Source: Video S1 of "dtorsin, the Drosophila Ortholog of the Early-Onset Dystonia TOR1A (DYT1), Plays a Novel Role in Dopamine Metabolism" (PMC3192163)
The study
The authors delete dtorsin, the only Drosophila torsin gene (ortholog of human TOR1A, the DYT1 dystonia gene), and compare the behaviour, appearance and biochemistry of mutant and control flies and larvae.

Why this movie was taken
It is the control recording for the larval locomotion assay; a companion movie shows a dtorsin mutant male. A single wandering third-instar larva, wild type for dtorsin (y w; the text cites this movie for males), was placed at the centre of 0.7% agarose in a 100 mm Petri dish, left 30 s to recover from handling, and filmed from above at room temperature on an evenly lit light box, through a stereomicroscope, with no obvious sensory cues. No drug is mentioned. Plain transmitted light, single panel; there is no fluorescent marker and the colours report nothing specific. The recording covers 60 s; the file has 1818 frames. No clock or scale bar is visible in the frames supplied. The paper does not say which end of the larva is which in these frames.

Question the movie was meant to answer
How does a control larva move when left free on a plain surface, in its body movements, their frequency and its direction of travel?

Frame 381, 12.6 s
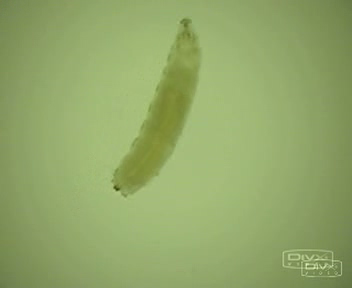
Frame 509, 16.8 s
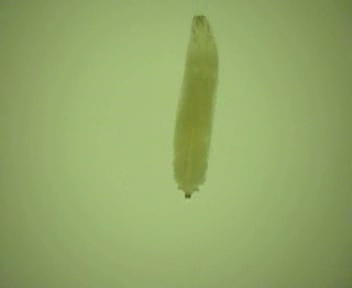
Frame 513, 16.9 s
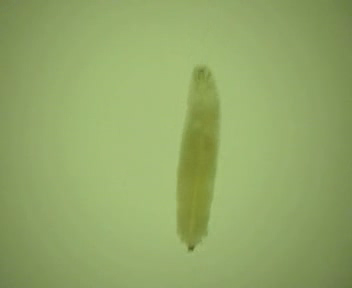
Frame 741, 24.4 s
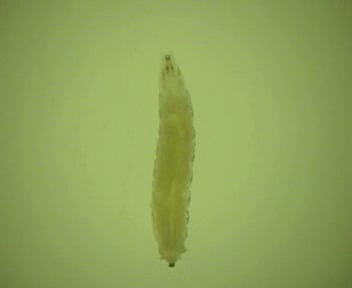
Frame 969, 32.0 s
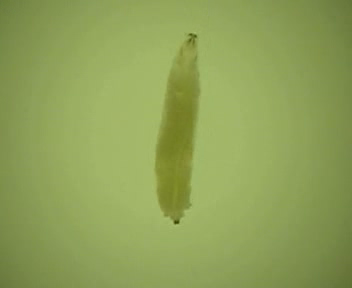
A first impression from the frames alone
The longest pause and head sweep coincide with a dish recentring, so it may be evoked, not spontaneous. Seen: at 22.3 s the head is at the field edge; by 24.0 s the whole body, tail included, lies about half a body length tailward, although the larva crawls forward. The notes put the tail still from 23.4 s and the rhythm stopping near 22.8 s, so the dish was most likely moved in the same second as the pause and sweep began. Established: larvae sense vibration with chordotonal organs and can respond by halting and swinging the head. Inference: the clearest interruption in this 'no obvious cue' control could be a response to the experimenter. Recentrings at 5.1, 16.9 and 55.1-55.5 s produced no comparable pause, so any effect would be probabilistic or depend on jolt strength or stride phase.

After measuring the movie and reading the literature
One long larval pause coincides with dish recentring
One control fly larva's longest pause began within about a quarter of a second of a hand-made dish shift, but it was the only one of about 33 such shifts in that minute to come with so long a pause, so the recording cannot say whether the shift caused it.

The decisive test, controlled nudges against an undisturbed dish, cannot be run here, and the tests that can be run disagree. The coincidence itself is real: one pause in one larva.

The larva swung its tail forward about every 0.93 s, then left 2.64 s between 21.94 and 24.58 s, the longest gap in the minute. Within it the dish was dragged tailward by about 102 px, half a body length: from 22.7 to 23.3 s nearly all of the body slides as a rigid object. The tail stays planted until about 24.2 s, after the dish stops at 23.5 s. The last wave reached the front at about 22.6 s; the next tail swing was due at about 22.86 s. The dish began moving between 22.60 and 22.73 s, so it led by one or two samples. The proposed refuter is not met. The sweep reaches 21 degrees, not the movie's largest, and the field edge hid the mouthparts just before.

The base rate weakens a causal reading. There were 33 moves of at least 12 px, the dish moving 46% of the time. Only 1 of 33 moves, and 1 of 13 at matched stride phase, fell in an interval above 1.5 s by tail swings. Interval did not scale with size or speed, and circular-shift tests on tail swings were mostly null (p 0.36 for all moves).

Evidence against chance must also be stated. Timed by body area, the 13 moves of at least 60 px went with longer intervals (p 0.013; 0.029 without this pause), and 6 of 7 long intervals contained an onset of a move of at least 40 px (p 0.013). The five largest moves preceded extra bending (p 0.026). These are uncorrected, and an operator following a slowing or turning larva could produce them. A second stop at 53.0-53.7 s came with the dish still, but 0.4 s after a 46 px move, so it is not a clean spontaneous control.

Vibration-evoked stopping and turning is known (PMC10586805, PMC4197435, PMC3748116), as are unprompted pause turns (PMC4446794). The source passages, Figs 2-5, 8 and S5 and Table S1 do not address recentring. In the two recordings opened, the dish moved 46% of the time for the control and 11% for the mutant; its effect is untested. Chance is favoured at about 50%, an evoked response about 33%.

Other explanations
(a) Evoked by the dish move, about 33%. For: move precedes the overdue swing by 0-0.26 s; 102 px is the fifth largest move; the large-move associations by body area and bending; the 1.32 s gap at 34.36-35.68 s also contains a 78 px move and a strong bend; vibration evokes stopping then turning; a small left bend follows the 16.9 s move. Against: 32 of 33 moves, and 12 of 13 at matched phase, without a comparable pause; the four larger moves (108-170 px) gave tail-swing intervals of only 0.79-1.06 s; no graded relation to size or speed; tail-swing tests mostly null. A true rate of 0.2-36% (1 of 13) or 0.1-16% (1 of 32) fits.
(b) Reverse or shared cause, about 14%: slowing or turning prompts the operator to recentre, or the larva at the field edge prompts a long correction. For: the head was cut off by the edge from 21.8 s. Against: the measured onset precedes the overdue swing. This could also produce the associations in a check.
(c) Tracking, codec or time-base artefact, about 3%: against, rigid slab motion, direct viewing and distinct frames. One-sample errors in order remain possible.

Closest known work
Nearest: PMC10586805 (opened, passages). Vertical vibration makes crawling larvae continue, pause, turn or reverse, with probability depending on strength and history; pauses and turns also occur without stimulus. Same: probabilistic stop-and-turn. Differs: calibrated vertical vibration, not hand translation of the dish.
PMC4197435 (opened, passages): larvae slow and then turn 2-3 s after a 10, 100 or 1000 Hz buzz, stable over dozens of repeats.
PMC3748116 (opened, passages): chordotonal neurons needed for normal head casting, crawling and hunching to mechanical stimuli.
PMC4446794 (opened, passages): runs interrupted by pause turns, generated by thoracic and abdominal networks.
PMC4345013 (opened, passages): motorised stage tracks single larvae; passages read give no test of stage motion evoking pauses.
PMC3156121 (abstract only): pause and sweep as a separate motor programme.
Left as new: only the untested question whether slow hand recentring evokes pauses; I found no paper on it in my searches, which were not exhaustive.

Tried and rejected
Background correlation for dish timing: failed. Dose-response: none. Four hand-chosen pauses: 2 of 4 preceded by a move, 1.25 expected, p 0.38. Bending after moves: p 0.068 (33 moves), 0.17 (13 of at least 60 px), 0.17 (8 with peak at least 40 px), 0.026 (5 of at least 100 px), uncorrected. Circular-shift test of stride intervals over 20 settings: tail swings mostly null, one p 0.025 resting on this pause; area minima positive for large moves. My first reading that the 53 s pause is a clean still-dish control is withdrawn: a move ended shortly before. The first reader's recentring list (5.1, 16.9, 55 s) is too short.

